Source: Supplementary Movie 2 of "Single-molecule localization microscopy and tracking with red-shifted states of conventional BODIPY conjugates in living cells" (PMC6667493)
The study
The authors use ordinary BODIPY dyes for super-resolution imaging and single-molecule tracking in living cells, and apply this to fatty acid analogs and lipid droplets in fed and fasted budding yeast (S. cerevisiae, W303 background; the exact strain in this movie is not stated).

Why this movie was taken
It is the conventional fluorescence view of lipid droplets in living fasted cells, not a single-molecule recording. Fasted cells were grown to stationary phase (about 30 h) and diluted into medium without glucose before imaging. The signal, shown in grey, is BODIPY-NL, a neutral lipid dye that labels lipid droplets, excited at 488 nm; dyes were normally added about 30 min before imaging. There is one panel and no separate marker for other organelles. The green line at the right edge is not explained. The methods give 20 frames per second; the printed clock runs from 0.00 to 24.95 s. The length of the scale bar is not stated for this movie (1 µm in the paper's yeast figures).

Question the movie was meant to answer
Where are the lipid droplets in fasted yeast cells, and how, if at all, do they move over time?

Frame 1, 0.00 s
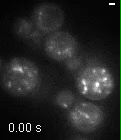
Each of these fasted budding yeast cells stores fat in lipid droplets: cores of triacylglycerol and sterol esters wrapped in a phospholipid monolayer. In yeast generally, droplets form from the ER and often stay attached to it. When growth stops, fatty acids no longer needed for new membrane are stored there; lipases, or uptake into the vacuole by lipophagy, can later release them. BODIPY-NL partitions into the neutral core, so it reports where fat is stored, but not which organelle holds a droplet. The movie asks whether droplets stay anchored or move over about 25 s, far too short to expect much change in fat stores.

At the start, the cells hold their fat in discrete, unevenly distributed droplets. The brightest cell has several intense foci, some strung along one side and others deeper in its outline; its left-hand neighbour has an elongated cluster, probably several droplets too close to resolve. A small cell, possibly a bud, has one focus at its edge. Other cells look dimmer, through less stored lipid, less dye uptake or a different focal depth. The weaker haze is probably dye in membranes plus out-of-focus droplets. Without a vacuole or ER marker, the interior foci cannot be assigned to either, and one frame cannot show mobility.

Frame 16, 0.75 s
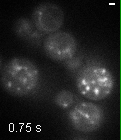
Lipid droplets in these fasted cells differ in mobility: some shift within a fraction of a second while others nearby stay put. In the brightest cell, the upper droplet of the pair along one side holds its place while its partner pulls away, wanders toward the cell margin, then drifts partway back. The deeper cluster repeatedly changes shape, leaving a dim focus and a bright one nearer the cell edge, although individual droplets cannot be followed through it. Several peripheral foci, the small cell's edge focus and the streak in the cell below barely move.

The reversals suggest random, confined jostling more than steady transport along actin. Stationary droplets are probably tethered, perhaps to the ER or to the outside of the vacuole, which droplets encircle in stationary phase in other work [PMC8348048]; mobile ones may be loosely held in cytosol or inside a vacuole, which this dye cannot distinguish.

The left-hand cell's elongated cluster loses its intense core by 0.25 s while neighbouring foci persist. That is too fast for lipolysis, so its droplets probably separated or left focus. A dim interior focus there also moves inward by about a tenth of a cell width by 0.75 s, an early sign that this cell too holds mobile droplets.

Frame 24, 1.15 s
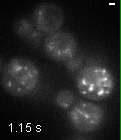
The brightest cell keeps shuffling its interior lipid droplets while its peripheral ones hold still, so mobility appears to depend on where a droplet sits. Its lower bright focus dims and smears by 0.95 s, then sharpens again nearer the margin, and is bright and elongated by 1.15 s, about an eighth of a cell width away. Because the brightness returns, fat was not consumed; the droplet, or more than one passing through the spot, probably moved through the focal plane. The lower member of the side pair shifts inward and the dim central focus hops toward it, backs off, then returns. That looks like repeated encounters, not fusion.

The upper pair member, the focus below it and the neighbouring cell's streak scarcely move, as expected of tethered droplets. Other work on glucose-starved yeast does not settle where such free motion is possible: mRNA-protein particles move less in the cytoplasm [PMC4811765], yet larger self-assembled particles move more [PMC9996311]. A fluid vacuole lumen would allow it, but without a marker this remains a guess.

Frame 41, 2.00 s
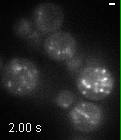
The brightest cell's interior lipid droplets meet and part again within tenths of a second, which argues against fusion: true coalescence would leave one lasting, larger droplet. The two central foci collapse into one intense round spot by 1.30 s, but it is drawn out again by 1.45 s. The elongated focus near the margin resolves by 1.30 s into a bright and a dim focus, supporting the view that it held more than one droplet. By 1.85 s several foci are separate, and by 2.00 s a bright one abuts the side droplet as a short bar.

If one droplet accounts for the shift between 1.70 and 1.85 s, it moved about an eighth of a cell width, fast for a droplet in crowded cytoplasm. That modestly strengthens the guess of a fluid vacuole lumen, though identities could be swapped.

The upper side droplet, the focus near the lower margin and the lower cell's streak keep their places, so the motion is local, not whole-cell drift.

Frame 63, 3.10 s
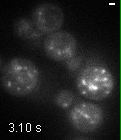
The brightest cell now lets its mobile lipid droplets roam across much of its interior, while a surrounding set stays put. The side pair's inner member swings inward by 2.20 s, is back beside its partner by 2.35 s, and has left that spot by 2.75 s, when bright foci gather deeper in the cell. Two intense foci then sit beside the opposite streak at 2.90 s, but by 3.10 s a bright, irregular cluster lies closer to the original side. These rearrangements fit repeated diffusive encounters; the cluster's uneven shape suggests several overlapping droplets, not one fused droplet.

The side pair's outer member and the foci near the margin frame this activity, as if mobile droplets share an open compartment. A vacuole remains a plausible guess, but loosely held cytosolic droplets could look similar.

The left-hand cell shows the same division: a faint central focus is clear at 2.35–2.55 s but soon fades, while its peripheral foci persist. The small cell's edge focus opens into two near 2.55 s and closes up again by 3.10 s, so it probably holds two droplets. The lower cell's streak stays anchored.

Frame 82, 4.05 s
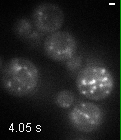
The brightest cell's mobile lipid droplets crowd together and then disperse, showing that the cluster at 3.10 s was a temporary gathering of separate droplets, as suspected, and not one large fused one. The cluster gathers toward the side pair's stationary outer droplet, with an intense round focus close to it at 3.40 s and a compact group against it at 3.60 s. It then opens into a branched chain, and by 4.05 s the interior holds a bright bar, probably two droplets, plus three distinct foci. Droplets that separate so readily have kept their own monolayers; any adhesion between them must be weak. They also pass the anchored droplet without carrying it off.

The surrounding foci and the opposite streak hold position, again fitting movement inside a bounded space, though the dye cannot show whether that is vacuole lumen or cytosol.

The small cell's edge focus opens again into a fainter pair from about 3.60 s, as expected of two droplets that shift against each other or in depth. The lower cell's streak looks beaded but fixed, as if several droplets were tethered in a row.

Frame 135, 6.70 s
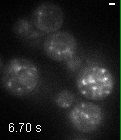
Over several seconds, the brightest cell's lipid droplets keep two distinct behaviours, with no sign of exchange: the surrounding foci hold their places throughout, so their tethers outlast the interval. One intense interior focus behaves in between. It loiters near the upper edge of the mobile region, drifting within about an eighth of a cell width from about 4.75 to 5.95 s, while dimmer droplets below it rearrange between almost every view, three or more being separate by 5.40 s. It then merges into a bar by 6.25 s, and by 6.70 s there is a cluster near the anchored side droplet and a bright focus deeper in the cell. The loitering droplet was therefore held loosely at most, perhaps against the edge of its compartment. No interior droplet is seen joining the fixed set for good.

Mobile droplets also smear into haze while anchored ones stay sharp, so they are probably moving through the focal plane or during the exposure. Rapid wandering in depth as well as sideways suits a roomy, fluid compartment such as the vacuole lumen, but does not identify it.

The left-hand cell gains a diffuse interior glow by 6.70 s, possibly from out-of-focus mobile droplets. The small cell's pair briefly looks like one focus at 5.40 s, then reappears, arguing against fusion.

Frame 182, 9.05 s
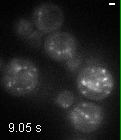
The brightest cell's free lipid droplets explore more of the space between the anchored ones, now approaching the lower margin. Around 7.10 s several foci line up there, and at 7.50 s an elongated signal, probably overlapping or moving droplets, points toward it. At 7.90 s the interior breaks into a chain of sharp foci, two of which sit side by side at 8.25 s. By 9.05 s most of them blur into a broad band around one clear focus. Sharp droplets have re-emerged from such haze before, so this is probably movement in depth or during the exposure, not lipolysis or fusion. If the compartment is a vacuole, this reach suggests a large one, as is common in starved yeast, though cytosolic movement remains possible.

The surrounding foci and the lower cell's streak keep their places. The left-hand cell's interior glow comes and goes and is weak by 9.05 s, while its peripheral foci stay, supporting mobile droplets passing out of focus there too.

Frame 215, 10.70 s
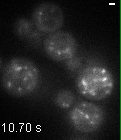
The brightest cell's droplets re-emerge from the haze seen at 9.05 s, supporting the view that they had blurred through motion or focus and that their fat had not been consumed. An irregular cluster forms toward the lower margin by 9.60 s, and by 9.90 s the cell shows an elongated central group with a separate focus below it. At 10.40 s several droplets form a bent chain leading from an anchored side focus to the lower margin, but by 10.70 s this has loosened and the centre has lost its bright focus. The droplets may be pausing against the edge of their compartment, perhaps the vacuole membrane from inside or out, but chance alignment would look the same.

Anchored foci on both sides stay put, though they look elongated at 10.70 s, probably because mobile droplets abut them. The left-hand cell regains a distinct interior focus by 10.70 s among its persistent peripheral ones, further evidence for mobile droplets there. The lower cell's beaded streak stays tethered.

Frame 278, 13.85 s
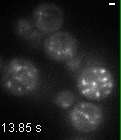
The brightest cell's mobile lipid droplets now linger at the lower edge of their space as well as crossing it. A bar reaching inward from the anchored side focus at 11.20 s is gone by 11.75 s, when an intense focus sits near the lower margin. A focus stays in that region through 13.85 s, shifting sideways by roughly a sixth of a cell width. If it is one droplet, it may be sliding along a boundary, perhaps the vacuole membrane; droplets replacing one another would look similar. Meanwhile two central foci at 12.80 s give way to a single one by 13.85 s, which need not mean fusion. The peripheral foci remain anchored.

The left-hand cell's interior focus fades, then foci reappear elsewhere in its centre by 13.85 s, again supporting mobile droplets.

The lower cell's streak now looks more like a continuous line bearing one fixed bright droplet. This modifies the beaded-row reading: the droplets may sit on a dye-stained membrane, such as ER or a boundary between vacuoles, although blurred neighbouring droplets could also form a line.

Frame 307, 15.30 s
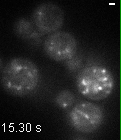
The brightest cell's droplet at the lower edge of its space drops out of focus but probably does not go far, which fits loose retention there and not rigid tethering. Its focus fades by 14.10 s and is only haze by 14.35 s; a blurred signal returns at the same edge by 14.60 s, persists to 15.05 s, then fades again. Meanwhile, droplets form a short chain from the anchored side focus to the centre at 14.35 s, separate into distinct foci by 14.80 s, and by 15.05 s leave the centre hazy, with an upright bar beside the side focus and another focus near the opposite side. By 15.30 s the bar is gone and one intense focus lies below the centre. Droplets apparently reach opposite edges of a shared space, as expected of diffusion within a boundary, perhaps the vacuole membrane.

The left-hand cell's central focus shifts, brightens lower down at 14.80 s, then blurs toward the lower edge; by 15.30 s the fixed foci there are joined by a faint row, so the mobile droplet has probably arrived among them. The small cell's pair tightens into one brighter focus; since it has re-separated before, fusion need not be invoked. The lower cell's line and its droplet remain fixed.

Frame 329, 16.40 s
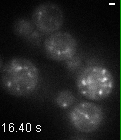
The brightest cell's lower edge regains a sharply focused mobile lipid droplet by 15.75 s, more than a second and a half after the last sharp view there, so this boundary is revisited without holding droplets permanently. The intense focus below the centre is gone by 15.50 s. Mobile droplets probably smear into the slanting band that joins an anchored focus to the lower interior at 15.65 s, and by 15.85 s one sharp focus sits at the lower margin. It gains a dim neighbour by 16.05 s, blurs at 16.20 s, and is sharp again by 16.40 s, about an eighth of a cell width farther round the edge. If it is one droplet, the curved path fits sliding along a boundary, perhaps the vacuole membrane; replacement by its neighbour remains possible. The anchored foci hold, while the centre is left hazy.

In the left-hand cell, a mobile droplet visits the lower edge: it brightens just inside the fixed bottom focus at 15.85 s, so that the two stand as a close pair, and has gone by 16.40 s, leaving the fixed focus in place. This too is a contact without capture. The lower cell's line and droplet stay fixed.

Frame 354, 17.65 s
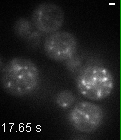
The brightest cell's lower boundary keeps a mobile lipid droplet nearby for this whole interval, so its hold there is loose but longer than a chance touch. The focus blurs, with a second hazy patch beside it at 16.80 s, stretches at 17.00 s, and is sharp and intense at 17.25 s almost where it began, then smears upright by 17.65 s. It can be linked from frame to frame throughout, so one droplet bobbing in depth against a boundary is the likelier reading, though exchange with a neighbour during the blurs remains possible. Droplets in the centre move more freely: one abuts the anchored side focus at 16.60 s, and two separate ones stand there at 17.25 s. By 17.65 s the upper focus lies farther inward. The anchored foci hold.

In the left-hand cell, a bright central focus appears by 17.65 s, while the lower-edge foci occupy the same places as at 16.40 s, as expected of tethered droplets that a mobile one had only visited. The small cell's edge signal has now been one compact, brighter focus for more than two seconds, so its two droplets may be stacked in depth, held together or fused. The lower cell's line dims while its droplet stays fixed.

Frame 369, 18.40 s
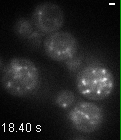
One of the brightest cell's mobile lipid droplets can probably be followed from one anchored neighbour to another, linking the two populations by brief contact and not lasting attachment. It starts beside the side pair's anchored droplet, moves inward to a bright spot at 18.00 s, turns back by 18.15 s, and by 18.30 s nears the anchored droplet close to the lower margin, forming a bar with it that persists at 18.40 s. Steps of about a tenth of a cell width and a reversal fit diffusion better than transport along one track. The upper central droplet meanwhile forms a bar with the anchored focus on the opposite side at 18.15–18.30 s, then eases back.

The lower-boundary focus blurs but re-sharpens slightly inward, strengthening the case for loose retention there. The anchored foci hold.

The left-hand cell's central focus fades by 18.40 s while its lower-edge foci keep their places, again favouring tethers for them. The lower cell's line is clear again, so its dimming was not structural loss.

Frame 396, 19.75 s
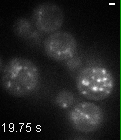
One of the brightest cell's mobile lipid droplets lets go of the anchored droplet it had reached near the lower margin, confirming that their bar was a reversible contact and not fusion. The bright focus stays beside its partner through 18.85 s, then separates by 19.10 s, leaving the dim anchored focus in place. It moves inward, about a fifth of a cell width in all, to the droplet loosely held at the lower boundary; the two form a bar by 19.20 s and still stand side by side at 19.75 s, though a third nearby focus at 19.30 s makes identities uncertain.

Elsewhere, two droplets appear to meet in an intense spot beside the anchored focus opposite the side pair at 18.95 s, and within a tenth of a second this has broken into haze. Another comes up against the side pair's anchored droplet by 19.50 s, giving a double spot by 19.75 s. Such contacts could be weak adhesion or simple crowding at the edge of a shared compartment.

The left-hand cell's upper cluster stretches a tail along the border of the round, hazy interior, withdraws it and extends it again, while the lower-edge foci persist, again suggesting both mobile and tethered droplets. The lower cell's line and droplet stay fixed.

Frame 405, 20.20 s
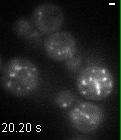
The brightest cell's mobile lipid droplets break one contact and form another within half a second, so touching a neighbour still does not commit a droplet to staying or fusing. The droplet beside the side pair's anchored member pulls away from 19.90 s, blurs, and is a distinct focus farther inward by 20.20 s, leaving its anchored partner in place; their double spot was a reversible contact.

The two droplets side by side near the lower boundary swing toward an upright arrangement, the brighter moving inward and the dimmer slightly deeper. By 20.20 s an upright bar reaches from the centre to that boundary, probably these two plus the droplet that had touched the anchored focus opposite the side pair and then left it. The pair's joint turn could reflect weak adhesion or chance diffusion. The dimmer droplet keeps near the boundary, again suggesting loose retention there.

In the left-hand cell, the upper cluster opens into two bright groups, confirming several droplets. Its lower-edge foci and the lower cell's line stay fixed.

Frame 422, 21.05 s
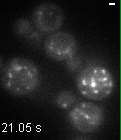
The droplet loosely held at the brightest cell's lower boundary loses its inner neighbour again, so the joint turn noted earlier did not reflect lasting adhesion. The upright bar breaks into haze by 20.35 s, leaving the boundary droplet distinct. A bright partner reappears beside it by 20.50 s, and the two sit close together until the partner moves inward, leaving a clear gap by 21.05 s. The boundary droplet shifts only about a tenth of a cell width along its edge, again suggesting retention without rigid tethering.

The droplet that had been near the side pair drifts to the centre by 20.60 s. There it ends a beaded row reaching the anchored focus opposite, then approaches the partner. The intense central focus with a short upward tail at 21.05 s is probably these two overlapping; earlier ones broke apart, so fusion cannot be inferred. Anchored foci hold.

In the left-hand cell, the group that split from the upper cluster tightens into one intense focus by 20.60 s, then slides along the border of the round interior toward its lower neighbour, nearly touching it by 21.05 s. That curved path fits a droplet moving along a compartment's edge. The lower cell's line sharpens, then fades, around its fixed droplet, probably through focus.

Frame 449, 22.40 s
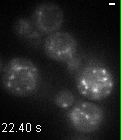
The overlapping droplets in the centre of the brightest cell separate within a quarter second, so the intense focus at 21.05 s was a passing encounter and not fusion. By 21.30 s a dim focus remains near the centre, with two bright ones farther down. They regroup into a slanting bar at the lower boundary by 21.70 s and an upright one by 21.95 s. That bar has gone by 22.20 s, leaving weaker, hazy foci, and by 22.40 s a bright, blurred signal is back at the boundary. Loss and return this fast fit movement in depth, not lipolysis. Another droplet, probably released from the bar, lines up below an anchored side focus, while the anchored set holds.

In the left-hand cell, the droplet that slid down from the upper cluster touches its fixed lower neighbour, forms a bar with it at 21.95 s, then separates and lies farther inward by 22.40 s, leaving the neighbour in place. Contact with a tethered droplet is therefore reversible in this cell too. The lower-edge foci stay fixed, and the lower cell's line remains in place.

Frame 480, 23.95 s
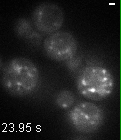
The droplet near the brightest cell's lower boundary stays close to that edge without settling, consistent with free movement inside a limited space. The blurred signal sharpens into an intense round focus by 22.65 s, moves nearer the margin through 23.20 s, then turns inward and sideways. By 23.95 s it is an elongated bar, probably two droplets, short of the anchored focus near that margin. If one droplet made this path, it rounded a curved boundary in steps of about a tenth of a cell width or less; exchange within the haze at 23.45 s is possible. The droplet lined up below the anchored side focus shifts beside it by 22.65 s, moves toward the boundary droplet by 22.90 s, then blurs, so that contact was also temporary. The anchored set holds.

In the left-hand cell, a slanting bar near the lower-left edge at 23.70 s gives way to a distinct focus farther inward, supporting a mobile droplet there; the nearby lower-edge focus fades but remains in place. The lower cell's line and droplet stay fixed.

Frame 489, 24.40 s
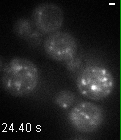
The bar near the brightest cell's lower boundary loosens as its mobile lipid droplets move apart, and a new encounter forms farther inward. The bar contracts to a compact focus by 24.10 s, with a hazy trail reaching across the interior. By 24.20 s that haze contains a second, dimmer focus beside the first. The two draw together at 24.25 s, and the bright one shifts inward by less than a tenth of a cell width, becoming a broad, intense spot by 24.40 s. This is probably two or more droplets overlapping, or one coming into better focus. Fusion cannot be excluded from the spot alone, but similar ones have come apart repeatedly. The anchored focus near the margin stays behind, and the other anchored droplets hold.

In the left-hand cell, a lower central focus sharpens by 24.10 s and blurs by 24.40 s, fitting movement in depth, while the edge focus beside it persists. The lower cell's line clears around its fixed droplet without moving.

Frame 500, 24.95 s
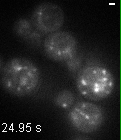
The brightest cell's mobile lipid droplets come apart once more, so the broad spot at 24.40 s was probably another passing overlap and not a lasting fusion. A dimmer focus appears on its inner side at 24.50 s, and the two form a bar by 24.60 s. By 24.75 s separate foci lie along a hazy slant toward the anchored focus opposite the side pair. That chain collapses into a diffuse patch at 24.85 s, and two bright droplets stand one above the other at 24.95 s, though their identities cannot be traced through the haze. The anchored foci hold.

In the left-hand cell, the lower central focus gives way to a diffuse central patch, fitting movement in depth, while edge foci persist. The small cell's former pair is still one compact focus, so fusion is possible there. The lower cell's line and droplet stay fixed.

Over 25 s, the brightest cell's mobile droplets have stayed within one roundish region about half a cell wide, with fixed foci just outside it. In the left-hand cell, six fixed foci lie almost on a circle around the mobile ones. Droplets tethered around a vacuole and others diffusing inside it would give this pattern; a vacuole marker is needed to confirm it.

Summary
Fasted yeast store neutral lipid in monolayer-coated droplets. In other work droplets encircle the vacuole in stationary phase and enter it on deeper starvation [PMC8348048]. BODIPY-NL shows two droplet behaviours here. In the brightest cell, a surrounding set of foci keeps its places from 0.00 to 24.95 s, probably tethered. Interior droplets rearrange within tenths of a second: those that can be followed move at least 3% of a cell width per 0.05 s frame, over ten times the frame-to-frame jitter of fixed ones. They cluster at 3.10 s, separate by 4.05 s, blur by 9.05 s and re-emerge by 9.60 s. Their motion fills one roundish region about half a cell wide, the same in both halves of the movie. Droplets loiter at its edges, as near the top around 4.75–5.95 s and the bottom around 11.75–13.85 and 15.75–19 s, without staying. The reversals fit confined diffusion better than directed transport. The left-hand cell has fewer mobile foci inside a ring of fixed ones; the lower cell's line and droplet stay put. The brightest and left-hand cells' total signal falls only about 5%, compatible with slight bleaching, so no loss of stored fat is evident, and 25 s is too short to judge turnover.

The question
This movie answers it partly. Droplets lie both near the cell edge and deeper in the cell outline, unevenly between cells. Many stay fixed, whereas the brightest cell's interior droplets move quickly, reverse and remain within a limited region; comparing 0.00, 4.05, 15.30, 20.20 and 24.95 s shows this. The left-hand cell supports the same division: six fixed foci lie close to a circle about 0.6 of a cell wide, and one droplet moves along its border from about 20.0 to 21.95 s. The authors' description of this movie says droplets are either tethered to the vacuole or diffusing fast inside it. The geometry fits that, at least for fixed foci next to the mobile region; some in the brightest cell lie farther out and could be held by the ER. No compartment is labelled, so organelle location is inferred. Crossings and movement through focus prevent reliable long tracks.

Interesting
1. Mobile droplets touch each other and anchored droplets, then part, as when the 20.20 s bar breaks up or the left-hand cell's bar of 21.95 s separates by 22.40 s. Their surfaces may resist fusion and adhere only weakly. The exception is the small cell: its edge pair, separable in most views from 3.60 s to about 14.6 s, is one brighter, compact focus from 15.30 s to the end. It may have fused, clung together or stacked in depth. I am fairly confident that most contacts are transient. Fast volumetric imaging with a droplet-coat protein would test this.

2. The lower cell's fixed droplet lies on a straight line, clearest at 15.30 and 24.95 s. The line could be ER, a boundary between vacuoles or a row of droplets. Its persistence is clear; its identity is a guess. Vph1 and Sec63 markers with z-stacks could distinguish these.

3. Neighbouring cells differ: the brightest has many mobile droplets, the left-hand cell a few, the others almost none visible. Uneven progress of lipophagy could explain this; in other work about 5% of wild-type cells had droplets inside the vacuole at 24 h and 25% at 48 h [PMC9927365], a span that includes the roughly 30 h used here. Dye uptake and focus could contribute, and my confidence is low from so few cells. Droplet tracking with a vacuole marker in wild-type and lipophagy-deficient cells would test this.

